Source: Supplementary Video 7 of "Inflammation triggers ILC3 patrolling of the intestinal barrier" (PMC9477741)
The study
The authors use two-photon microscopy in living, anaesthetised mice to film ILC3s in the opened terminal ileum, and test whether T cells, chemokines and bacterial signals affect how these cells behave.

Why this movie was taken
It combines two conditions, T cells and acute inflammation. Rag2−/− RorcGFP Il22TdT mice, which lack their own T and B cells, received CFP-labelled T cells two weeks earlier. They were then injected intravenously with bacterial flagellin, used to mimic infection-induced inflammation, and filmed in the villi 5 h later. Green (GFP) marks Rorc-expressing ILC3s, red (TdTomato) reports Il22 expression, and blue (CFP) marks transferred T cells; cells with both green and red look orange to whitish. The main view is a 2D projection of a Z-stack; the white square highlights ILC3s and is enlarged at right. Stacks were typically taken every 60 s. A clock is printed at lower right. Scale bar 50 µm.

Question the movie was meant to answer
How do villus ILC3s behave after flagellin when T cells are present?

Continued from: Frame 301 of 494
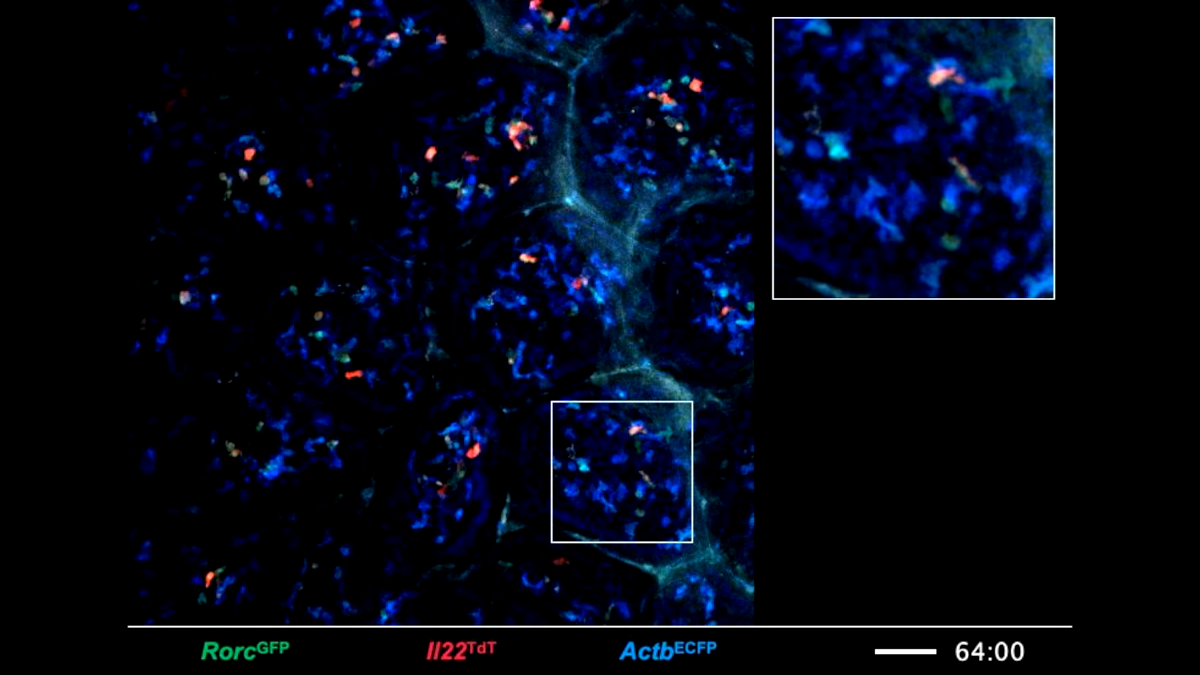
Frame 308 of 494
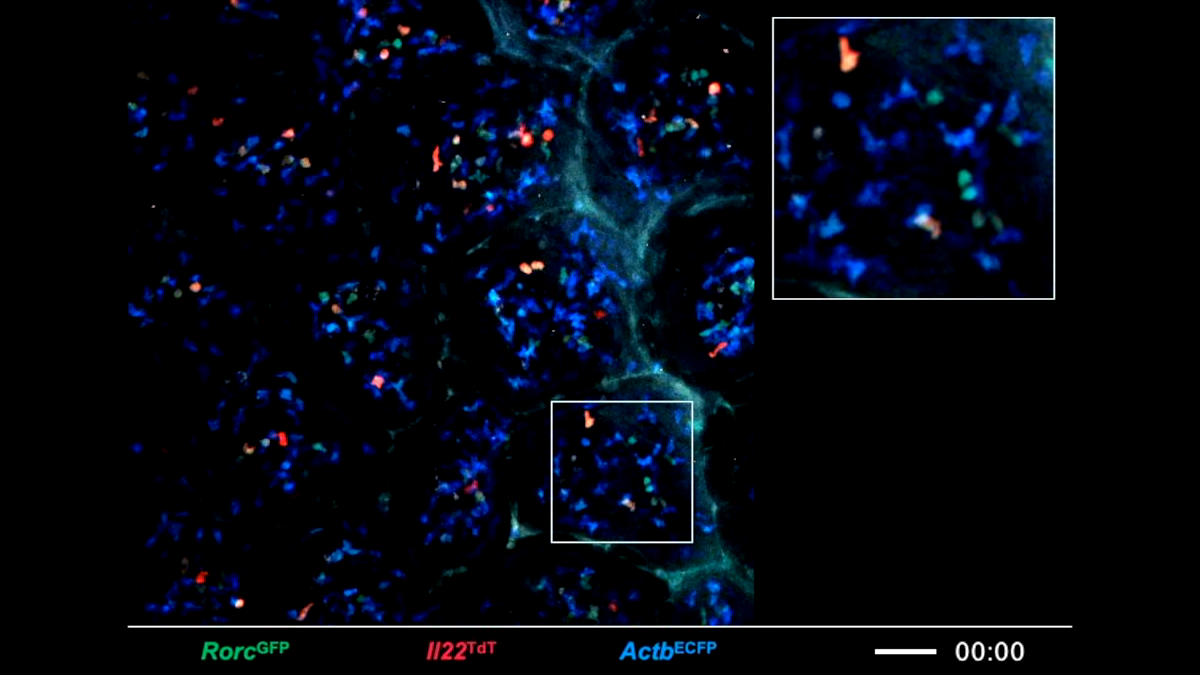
The paler Il22-reporting ILC3 ends its fast inward run in a pause. Between 64:00 and 65:20 it contracts from a slender body into a compact one, moving only 2–3 µm, probably because it has withdrawn its leading protrusion. The TdTomato-rich cell also reshapes in place, and its pinker look fits T cell overlap. Across the villus, the GFP-only ILC3 that had rounded up stretches about 5 µm and partly clears the CFP signal, supporting my overlap reading.

The clock then resets to 00:00 and the starting arrangement apparently returns, so this is a replay of the same villi. The sudden repositioning of ILC3s and T cells is not migration, and no cell has switched its reporter.

Two Il22-reporting ILC3s are present in the enlarged villus at both the start and the end. Despite long, winding paths among T cells, they have probably stayed within it, which fits local patrolling better than exit. Without a no-flagellin comparison, this motility still cannot be assigned to inflammation.

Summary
ILC3s live among T cells in the villus lamina propria, where IL-22 supports the epithelial barrier. From other work, flagellin sensed by myeloid cells drives ILC3s to make IL-22 through IL-23, while T cells restrain ILC3 activation. Here, 5 h after flagellin, two Il22-reporting ILC3s in the enlarged villus remodel within the first 3 min, then crawl, with runs of about 5–12 µm/min. They converge by 16:00, overlap until about 24:00 and separate by 25:20; their identities cannot be carried securely through that overlap. Afterwards, both visit the villus margin and return inward, pausing and running out of step (for example, one crosses the villus to the margin by 48:00 and nears the core by 54:40, while the other runs inward at about 64:00). Some GFP-only ILC3s also crawl after pauses, while others stay local. T cells regroup throughout without visibly stopping them. Protrusion, contraction and repolarisation probably drive these cycles. Signal dims across the field over the first 10 min and slowly recovers, probably a depth shift, so fading or brightening of single cells is weak evidence of reporter change. The clock resets after about 65 min, when the same sequence replays.

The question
After flagellin with T cells present, villus ILC3s are motile but uneven: some patrol by stop-and-go crawling, many reshape locally, and a few barely move. The movie answers this descriptive question clearly for the enlarged villus and partly for the wider population. Frames 136–166 show sustained crawling past stationary neighbours, 196 separation, 208–215 crawling by Il22-reporting and GFP-only cells, and 249–301 margin visits and re-entry. Stationary neighbours rule out drift as the main cause. The movie does not itself show that inflammation overrides T cell control, because it has no no-flagellin or T cell-free comparison and no view before injection. The study's companion movie with T cells but no flagellin (Supplementary Video 6) supports that conclusion: tracked Il22-reporting cells there shift more than 10 µm in about 6% of 4-min windows, against about 19% here (11% against 23% when both are linked every 4 min). This is one movie per condition, in projection and with different frame intervals, so it is supportive rather than decisive.

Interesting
First, two ILC3s visit the villus margin, then return inward. This could be local surveillance confined by tissue architecture, or attraction to changing cues. The returns are fairly sure; confinement is less sure because of identity gaps and the projection. Longer three-dimensional tracking with labelled epithelium, vessels and matrix, compared with random-walk models, would test it.

Second, ILC3s switch between rounded pauses and elongated runs independently of neighbours; one GFP-only cell rests for about 10 min, then resumes after 46:40. This could reflect intrinsic polarity cycling. The switching is fairly sure, the mechanism speculative. An actin reporter and acute ROCK or Arp2/3 inhibition would test it.

Third, visible TdTomato is neither necessary nor sufficient for crawling, so motility and Il22 expression may be separately controlled: GFP-only cells crawl, while a bright double-positive cell in a neighbouring villus stays within about 11 µm of its start for the whole hour. I am moderately sure, because the sample is small and a stable reporter may outlast transcription. Tracking many cells with a destabilised Il22 reporter, and manipulating IL-23 and chemokine signals separately, would test it.

